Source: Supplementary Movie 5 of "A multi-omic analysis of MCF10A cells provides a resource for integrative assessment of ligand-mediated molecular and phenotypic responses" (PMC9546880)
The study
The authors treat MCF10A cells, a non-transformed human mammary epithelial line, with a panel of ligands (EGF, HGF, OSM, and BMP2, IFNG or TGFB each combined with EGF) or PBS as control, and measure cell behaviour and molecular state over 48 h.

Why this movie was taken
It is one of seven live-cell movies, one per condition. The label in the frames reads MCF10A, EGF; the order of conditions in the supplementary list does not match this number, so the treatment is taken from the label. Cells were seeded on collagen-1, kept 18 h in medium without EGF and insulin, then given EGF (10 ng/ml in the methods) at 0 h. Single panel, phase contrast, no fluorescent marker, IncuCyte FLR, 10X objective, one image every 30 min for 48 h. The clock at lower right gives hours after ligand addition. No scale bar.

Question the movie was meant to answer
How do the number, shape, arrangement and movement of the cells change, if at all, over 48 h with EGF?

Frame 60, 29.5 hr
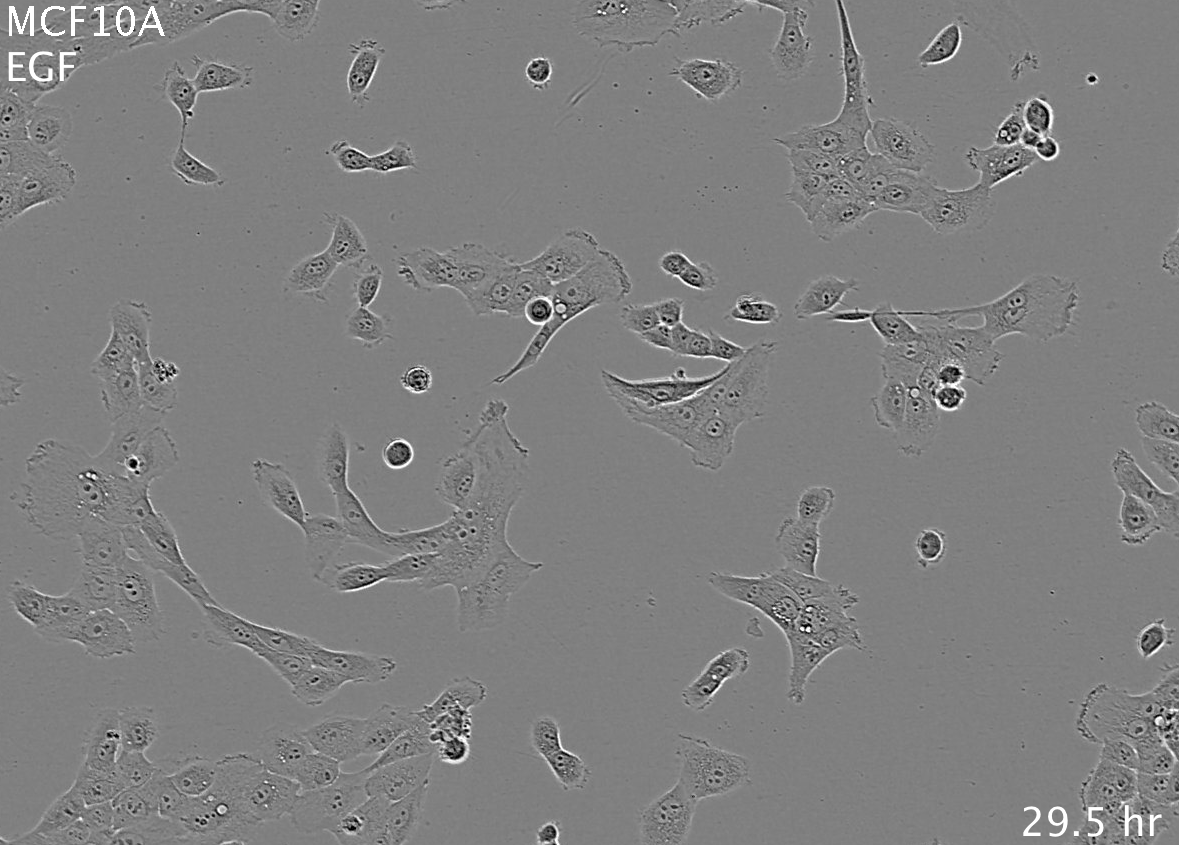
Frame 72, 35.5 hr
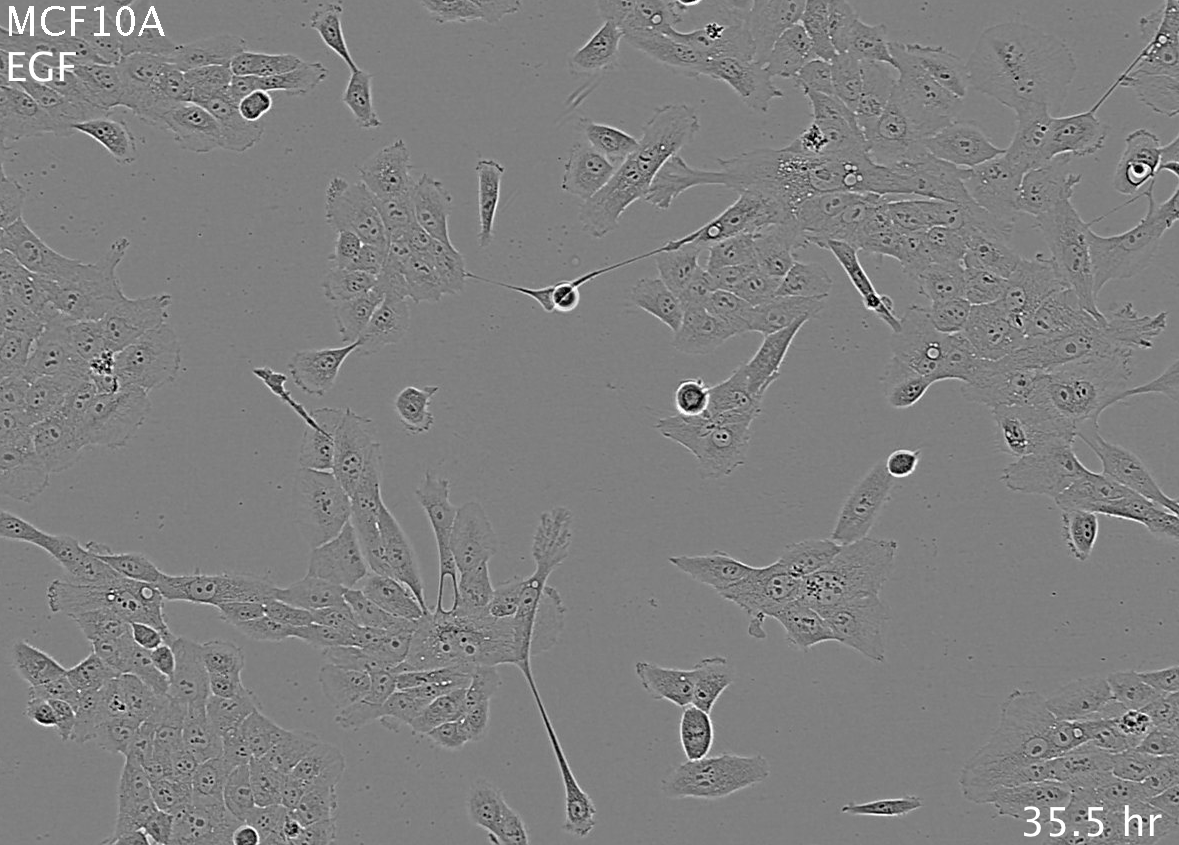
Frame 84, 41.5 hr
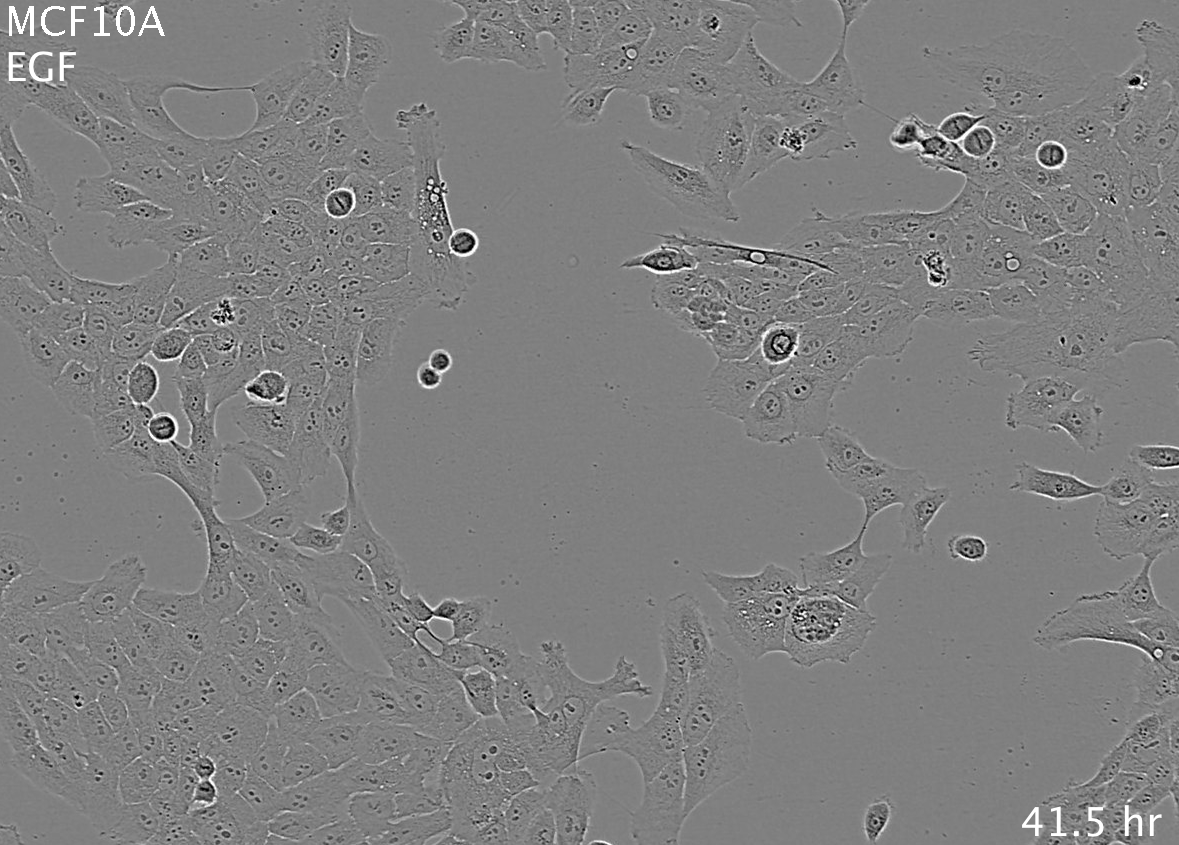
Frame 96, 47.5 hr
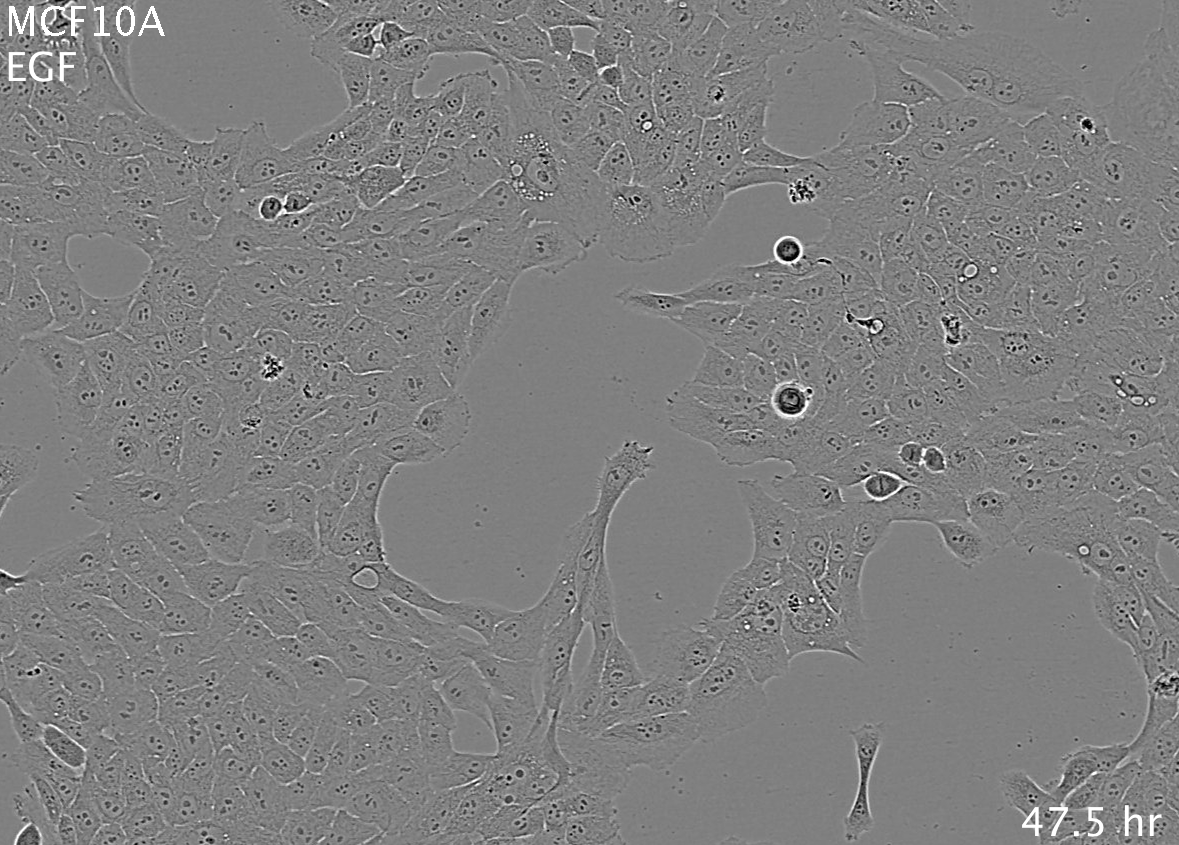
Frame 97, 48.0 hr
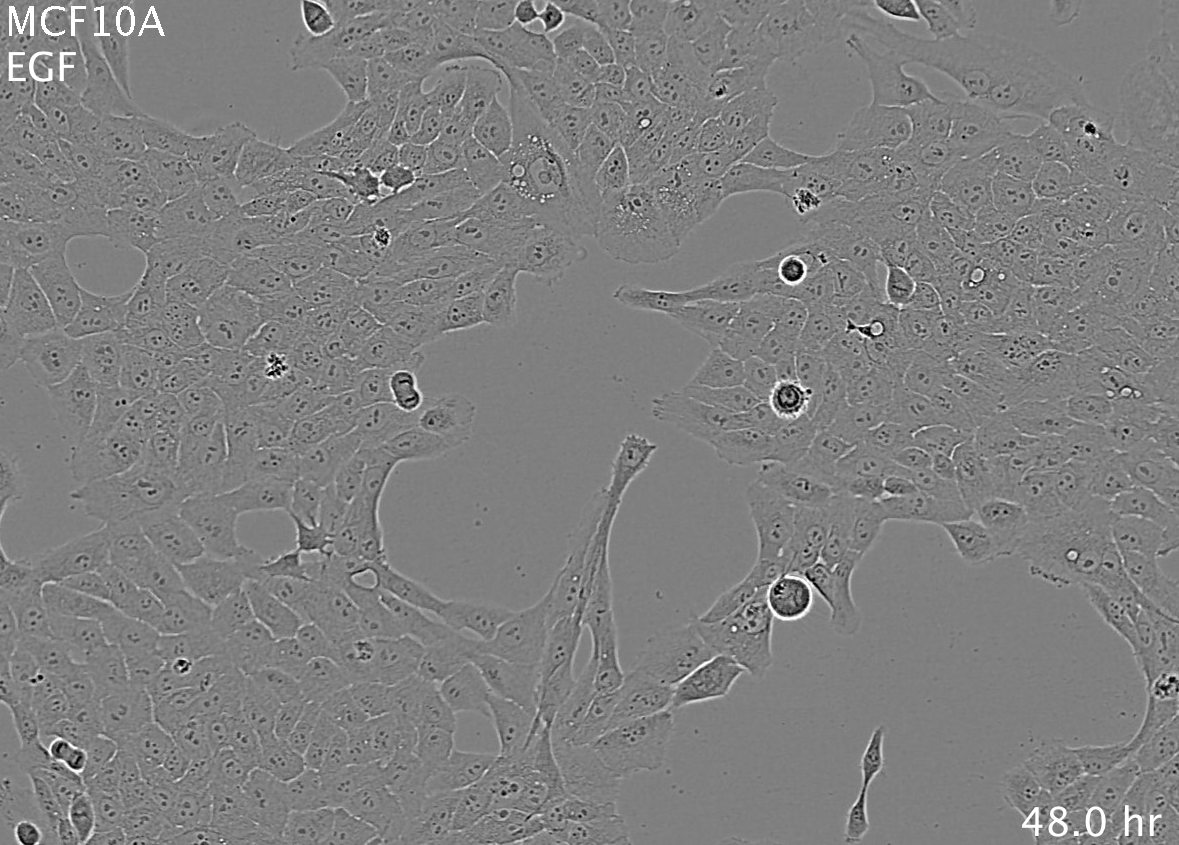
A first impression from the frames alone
One cell stays spherical on living tissue for about 13.5 h, without dividing, respreading or detaching. Seen: a dark spindle cell of the trio is round by about 34.5 h (note 15). A thick-haloed sphere in the same neighbour context is present in every later sheet to 48 h, with an internal ring or central body in several views. Neighbours pack around it, and small peripheral blebs become a fringe at 46.5-48 h. Known: the fast mitoses in this movie finish within about 0.5-1.5 h, and MCF10A cells are known for entosis and for anoikis when poorly attached. Inference: options are prolonged mitotic arrest ending in death or slippage, a cell-in-cell structure, or a very slow, non-extruded death. Its passage from a thin dark spindle straight to a sphere does not look like ordinary mitotic entry. The notes favour death but do not explain the long persistence.

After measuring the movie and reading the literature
A rounded cell persists 13.5 hours, possibly alive
One mammary epithelial cell pulled in from a spindle to a ball and stayed nearly round for the last 13.5 hours of the movie without dividing; its inside looks more like a resting nucleus than a dividing cell, but no test of life or death was possible.

The test that would settle the biology, a viability or nuclear marker, cannot be run on this unlabelled movie. What can be checked is shape.

The observation holds for one cell. A dark spindle pulls in between 33.5 and 34.5 h, leaving tails, and is a sphere until the movie ends at 48 h. It is followed in every frame, and a small particle on the spindle is still on the sphere at 48 h. A separate detector finds the same 13.5 h track.

Two parts of the first reading need narrowing. The cell is temporarily oval at 40-43.5 h, though halo brightness does not clearly change. Its fringe comes and goes from 36.5 h and is not a late sign only.

Inside is a bright disc with a dark dot, like its nucleus before rounding. As a control I measured spheres lasting an hour or less, many of which split in the next frame. Of 115 with a similar halo, only 2 reach the target's median inner-ring contrast. The target is a single, larger cell, so size could contribute, and an enclosed cell could also give a strong ring. I infer interphase rather than mitotic arrest. Strong halo and no visible host nucleus disfavour engulfment, and in another cell line detached interphase cells barely enter monolayers.

Is it alive? Of two spheres followed while riding on other cells here, the target did not respread and one other did. That other sphere stays round from about 25 to 39 h, becomes a nucleated spindle by 40.5 h, and rounds again by 45 h. It lay over a spindle neighbour just before, so its identity at the change is a careful reading. Long rounding can thus be reversible in this culture, but one case does not show that the target was alive. Slow death stays at about 25%.

None of five other movies opened shows the same event. Three (OSM, IFNG+EGF, BMP2+EGF) have some sphere for 8 h or more, several of a different kind; the longest disappears after 18 h.

The text passages, Figs 1, 2 and 7, and Supplementary Fig. 1 do not report it. The nearest paper opened already describes interphase rounding, viability and respreading after partial loss of adhesion. What is left is one spontaneous MCF10A example whose cause and fate are untested.

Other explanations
1. Slow or stalled death (anoikis-like), about 25%. For: blebby rim, attached particles, no recovery by 48 h; the BMP2+EGF sphere later disappears. Against: no shrinkage or fragmentation over 13.5 h, fringe and flattening reverse. Not excluded; needs a caspase and permeability dye.

2. Prolonged mitotic arrest, about 6%. For: spherical, similar halo. Against: ring and dot persist from before rounding, no plate seen in 28 frames although plates are visible in neighbours; inner contrast above 113 of 115 short-lived spheres. Slippage with a reformed nucleus is not separately tested.

3. Cell-in-cell, about 7%. For: concentric rings, neighbours packed round it; cell-in-cell-like bodies occur in IFNG+EGF; the high inner-ring contrast of a check is also what an enclosed body would give. Against: strong outer halo throughout (207-242 of 255), no crescent host nucleus. Needs z-stacks.

4. Several cells rounding in turn or a tracking error, about 1%: continuity and the attached particle argue against it.

5. Dead body from the outset, under 1%: it was a spread, changing cell before 34 h.

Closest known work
Nearest opened: PMC10165398 (passages), Dynamics of cell rounding during detachment. Same: interphase cells can round with retraction fibres, resembling mitotic rounding, remain viable in suspension and respread. Different: imposed by Accutase, including HeLa cells. Left as new: one spontaneous, unlabelled MCF10A example on EGF, seated on a sheet for 13.5 h, viability unknown.

PMC5505699 (passages): mitotic rounding drives entosis into adherent hosts; detached interphase 16HBE cells barely penetrate a monolayer. Makes rival 3 less likely if the cell is in interphase; different cell line.

PMC12496203 (passages), MCF10A ligand live imaging of related design: no returned passage describes long-rounded cells.

Not opened, search results only: PMC5624876 (entosis stages in adherent A431 and MCF7); PMC4818842 (anoikis in MCF10A) and PMC4058132.

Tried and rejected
Ring tracking alone failed at frames 82-85. Co-movement with the sheet: image correlation too low (median 0.25; x and y correlations 0.46 and 0.04), no conclusion, so that neighbours carry the sphere is not shown. Edge roughness as a death clock: noisy, neighbour-contaminated. Mean halo brightness did not drop clearly during the flattening (207-242 throughout), so it does not support that change. Aspect ratio contaminated. Interior mean brightness did not separate target from short-lived spheres (86 against 85). One TGFB+EGF field held no persistent sphere. Label-text tracks removed.

